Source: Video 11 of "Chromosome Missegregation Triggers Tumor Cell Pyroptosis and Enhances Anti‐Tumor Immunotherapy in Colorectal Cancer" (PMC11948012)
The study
The authors change the levels of the transcription factor YY2 and of the mitotic checkpoint gene BUB1B in human colorectal cancer cells (HCT116), and study cell division and cell fate.

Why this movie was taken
It belongs to a set of three comparing control cells (pcCon, empty vector), YY2-overexpressing cells, and YY2-overexpressing cells with BUB1B knocked down. By its caption this is the control. The file number could instead suggest the third condition, so the treatment is not fully certain. Live cells were stained with Hoechst 33342, which labels DNA; it is shown here in green. It is a single panel from an inverted fluorescence microscope, with one cell near the centre at the start and parts of others at the edges. Images were taken every 5 min; the printed clock (read as hours:minutes) runs from 00:00 to 01:00 over 13 frames. No scale bar is given.

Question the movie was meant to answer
How does the DNA of the followed cell change in shape, brightness and position over time, and with what timing?

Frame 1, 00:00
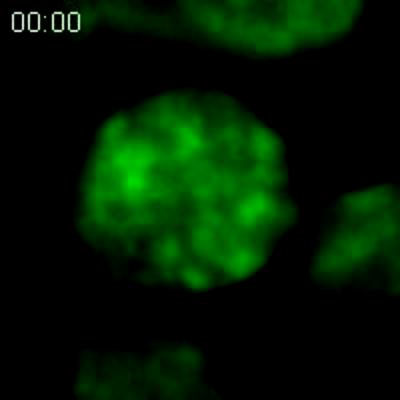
The cell being followed is an HCT116 colorectal cancer cell that is probably in late G2 or just beginning prophase. Its Hoechst-stained DNA is gathered into dense clumps separated by weaker regions, some bulging at the nuclear edge and giving it a knobbly outline. The partly visible neighbours have dimmer DNA, but their chromatin is nearly as clumped, so coarse heterochromatin in an ordinary nucleus could give the same picture. If this is prophase, CDK1 and condensins would be starting to compact chromatin into separate chromosomes. The DNA still fills a broad, rounded territory with no plate, so the chromosomes have not congressed. Hoechst cannot show whether the nuclear envelope has broken down.

In a normal division, spindle microtubules capture kinetochores and bring chromosomes to the equator. Unattached kinetochores keep the spindle checkpoint active: BUBR1, the BUB1B product, joins MAD2, BUB3 and CDC20 in a complex that restrains APC/C. Once every kinetochore is attached, APC/C triggers destruction of securin and cyclin B1, and separase frees the sister chromatids. The study asks how YY2 and BUB1B levels alter this timing and fidelity. This cell is probably the control, so alignment time, anaphase onset and any lagging DNA are the readouts to follow.

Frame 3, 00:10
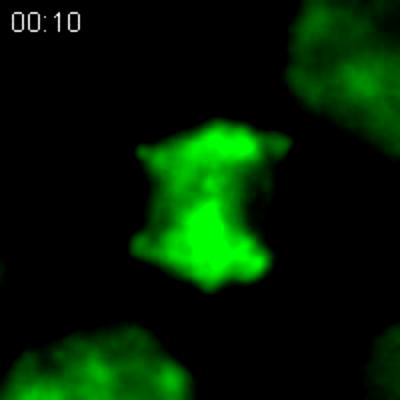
The cell is now in prometaphase: its chromosomes have condensed strongly but are not yet aligned. Two brighter masses lie at opposite ends of one continuous body of DNA, with weaker signal and a small dense spot between them and arms projecting sideways from both ends. One explanation is a ring of chromosomes around a young spindle, seen partly edge-on so that its two ends look densest; such rings form early in prometaphase in other human cells. Early anaphase is unlikely, because no gap divides the masses and the sisters would have had to align and part within 5 min. RPE1 cells take about 20 min from envelope breakdown to segregation (PMC10620154).

Until 00:05 the chromatin clumps kept nearly the same arrangement. By 00:10 the DNA covers about 60% of its former area while its summed signal is almost unchanged, apart from some saturation, so the brightening mainly fits the same DNA packed more tightly. Entry into prometaphase within 5 min is plausible. The neighbouring nuclei changed completely, however, so a skipped interval or a different cell remains possible, and this gap should not be used to measure mitotic duration.

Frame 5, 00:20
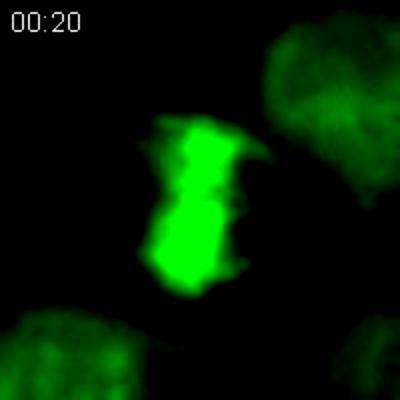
The cell is gathering its chromosomes into a metaphase plate seen roughly edge-on. Over 10 min the DNA kept nearly the same length, narrowed by about a quarter from both sides and filled in between its two dense ends as a continuous bar. This is what congression should do: chromosomes move inward along the spindle axis without the body of DNA splitting. The abrupt change in the neighbours before 00:10 still leaves the cell's identity across that gap unsettled, but from 00:10 the same cell and the same neighbours can be followed.

Congression is uneven: one half of the bar compacted by 00:15, the other by 00:20. Chromosomes or their arms still project sideways, probably toward the poles of a spindle lying across the bar. Kinetochore motors such as CENP-E and polar ejection forces on the arms probably drive this gathering. If any projecting chromosomes lack proper attachment, BUBR1-containing checkpoint complexes would still hold back APC/C. Edge-on overlap and saturated signal prevent reading the brightening as compaction alone.

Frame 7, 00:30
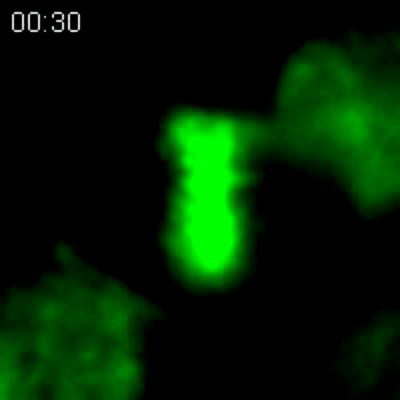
The cell has nearly finished aligning its chromosomes and now holds a tight metaphase plate, supporting the 00:20 reading of late prometaphase. The chromosomes came into line unevenly again: at 00:25 one end of the plate was still splayed, with weaker DNA on both sides, and by 00:30 most of that DNA had joined a straighter, more uniform bar. Balanced pulling by microtubules on sister kinetochores probably narrows the plate this way. The plate also tilted slightly, perhaps as cortical dynein pulled on astral microtubules and turned the spindle.

The DNA has not split, so anaphase has not begun. Either a few kinetochores still keep BUBR1-containing checkpoint complexes active, or the checkpoint is already satisfied and securin and cyclin B1 are still being degraded; Hoechst cannot distinguish these. A small side projection remains, and a faint signal links the splayed end to the neighbouring nucleus. That link is probably overlap with the neighbour's out-of-focus DNA rather than a lagging chromosome.

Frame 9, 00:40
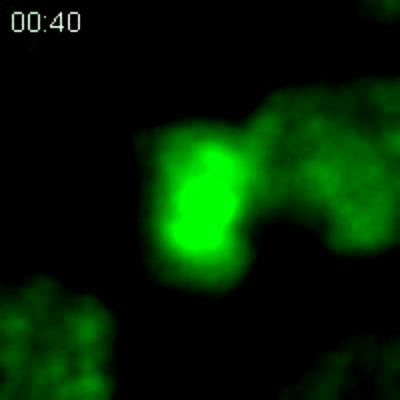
The cell still has not visibly separated its sister chromatids, and its compact metaphase plate has changed shape. By 00:35 the bar had bent and narrowed, with weaker DNA flanking it and one end splayed again; by 00:40 the dense core was about a quarter shorter and wider than at 00:30, inside a broad, soft halo of Hoechst signal.

The spindle has probably rolled or tilted, so the plate is now seen obliquely and partly out of focus. The faint outer edge of the DNA still spans more than 90% of the plate's earlier length, so the ends have dimmed more than they have withdrawn. A neighbour away from the dividing cell keeps its chromatin texture, arguing against a general loss of focus. Alternatively, chromosomes have slipped from the equator through unstable attachments, or anaphase has begun along the viewing axis, with the sister sets overlapping. Early loss of cohesion is less likely, since in HeLa and RPE1 cells it typically follows an extended metaphase arrest (PMC3149067). Two separated masses in later frames would favour anaphase; a restored bar would favour tilt or realignment.

The adjacent nucleus shifted and the faint link moved with it, supporting overlap rather than a lagging chromosome.

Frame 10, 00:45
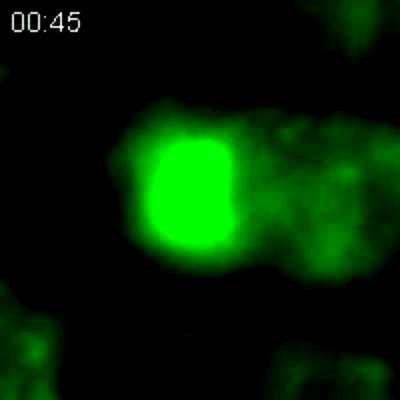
The cell still shows no separated sister chromatids. Its chromosomes now present as one broad, smooth-edged block of dense DNA, about as long as the 00:40 core but distinctly wider, so neither outcome proposed then, a restored bar or two masses, has appeared.

Continued spindle rotation is the likeliest explanation, turning the plate's face further toward the viewer. Widespread chromosome slippage or cohesion loss fits less well, because scattered chromosomes should give a ragged, less dense mass. Anaphase along the viewing axis also remains possible: two overlapping sister sets could produce such a block, and the saturated Hoechst signal would hide a gap between them or the central clearing of a face-on plate. The slight indentation facing the neighbour is too shallow to call a split.

The checkpoint state therefore cannot be read here, and anaphase onset cannot be dated. The adjacent nucleus has moved and its weak signal now meets more of the block's flank, still consistent with overlap.

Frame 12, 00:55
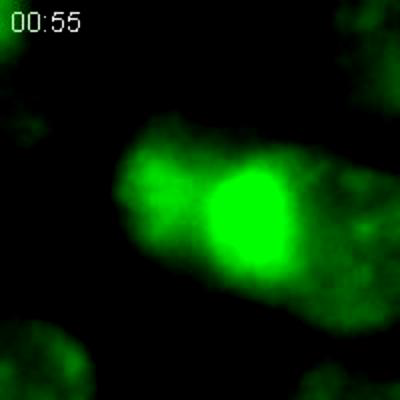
The cell now appears to be separating its sister chromatids. By 00:50 its block of DNA had grown and stretched to about 1.4 times as long as wide, with its long axis turned away from the line of the old plate and close to the axis on which the sets then parted. By 00:55 it had become two masses, with a weaker one on the side away from the neighbouring nucleus. Movement across the former plate is expected along the spindle axis and favours anaphase over simple tilt. Most likely APC/C had triggered securin destruction and separase had cut cohesin, letting kinetochore microtubules and spindle elongation pull the sets apart. The stretch suggests that anaphase had begun by about 00:50; clear separation dates to 00:50–00:55.

The sets look unequal. A tilted spindle could leave the weaker one out of focus, and the brighter one lies against or over the neighbouring nucleus, whose own Hoechst signal adds to it. Unequal segregation is also possible, because the bright mass still covers about four-fifths of the area of the 00:50 block. Saturation prevents comparing DNA content. The signal between them could be blur, trailing arms or a bridge, so faithful segregation is not established.

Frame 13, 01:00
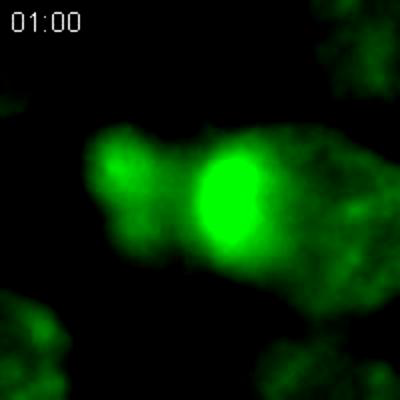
The cell continues to segregate its chromosomes, which strengthens the anaphase reading. The centres of the two DNA masses are now about a quarter to a third farther apart than at 00:55, and the zone between them has dimmed to little more than half. The brighter set moved only about as much as the neighbouring nuclei drifted, but the weaker set moved clearly farther, so the widening gap is real and not drift. The brighter set has narrowed and is slightly indented on its outer side, as expected when kinetochore microtubules draw chromosomes into an arc around a pole. Spindle elongation probably adds to the separation.

That narrowing weakens the 00:55 size argument for unequal segregation, but the weaker set now shows two unequal lobes. It may be tilted out of focus, or some of its chromosomes may be displaced. The diffuse signal between the sets shows no discrete bridge or lagging chromosome, though blur could hide one.

The waist in the DNA signal does not prove furrowing, because Hoechst does not mark the cortex. The movie ends before daughter nuclei clearly re-form, leaving cytokinesis and segregation fidelity unresolved. Clear separation follows the first recognisable plate by about 30–35 min.

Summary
An HCT116 cell must compact its chromosomes, attach them to spindle microtubules and align them before separating the sisters. Unattached kinetochores keep BUBR1-containing checkpoint complexes restraining APC/C; once that restraint ends, separase can cut cohesin. Only DNA is labelled here, so these molecular steps are inferred.

At 00:00–00:05 the cell has clumped chromatin, fitting late G2 or early prophase, although its neighbours are nearly as clumped. By 00:10 it holds condensed, unaligned chromosomes, best read as prometaphase, but the neighbours also change abruptly, so continuity across this step is doubtful. The chromosomes gather into a recognisable plate by 00:20, with some still projecting, and a tighter one by 00:30. From 00:35 to 00:45 the plate bends, blurs and becomes a broad block, probably through spindle tilt, though the block may include early anaphase. By 00:50 it stretches near the later division axis, by 00:55 it is two masses, and by 01:00 they are about a quarter to a third farther apart, as expected in anaphase. The movie ends before nuclei re-form or cytokinesis can be judged.

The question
The movie answers this partly. The DNA goes from a broad, clumped nucleus (00:00) to a dense bar (00:20–00:30), a wider block (00:45) and two masses (00:55–01:00). Between 00:05 and 00:10 it brightens locally while its area falls by over a third and its summed signal stays nearly constant, as expected of compaction, but saturation prevents measuring DNA content. The masses part across the former plate, and their gap widens beyond the drift shared with neighbours. Clear separation comes 30–35 min after the first recognisable plate; anaphase probably began by about 00:50 and may have begun earlier. The possible break before 00:10 prevents measuring total mitotic duration. Another control cell of the same study took about 30 min from plate to separated masses, so this timing suits a control without proving it. Segregation fidelity is unresolved, and one cell of uncertain treatment cannot show effects of YY2 or BUB1B.

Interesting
1. The compact plate loses its shape after 00:30. Spindle tilt is likeliest: the other control cell turned its plate face-on about 10 min before its DNA separated. Chromosome slippage would mean unstable alignment; cohesion fatigue is less likely, because it typically follows an extended metaphase arrest (PMC3149067). Confidence in the change is high, in its cause moderate. Three-dimensional imaging of H2B, kinetochores and spindle poles would separate these.

2. The sister sets look unequal, and the weaker one has two lobes at 01:00. This could be defocus on a tilted spindle, added signal from the neighbour behind the brighter set, or missegregation. Confidence in true inequality is low. Unsaturated z-stacks, followed through G1 and then chromosome FISH on both daughters, would test it.

3. The cell divides roughly along the line to the adjacent nucleus, which came nearer before separation. In MDCK cells, E-cadherin and LGN at contacts orient spindles (PMC5216124), so contact may guide the axis here. This is speculative: the plate already faced roughly this way at 00:20, when that nucleus lay well off the axis and apart, and no membrane is visible. Measuring spindle angles against labelled contacts in many cells, with and without LGN or E-cadherin depletion, would test it.

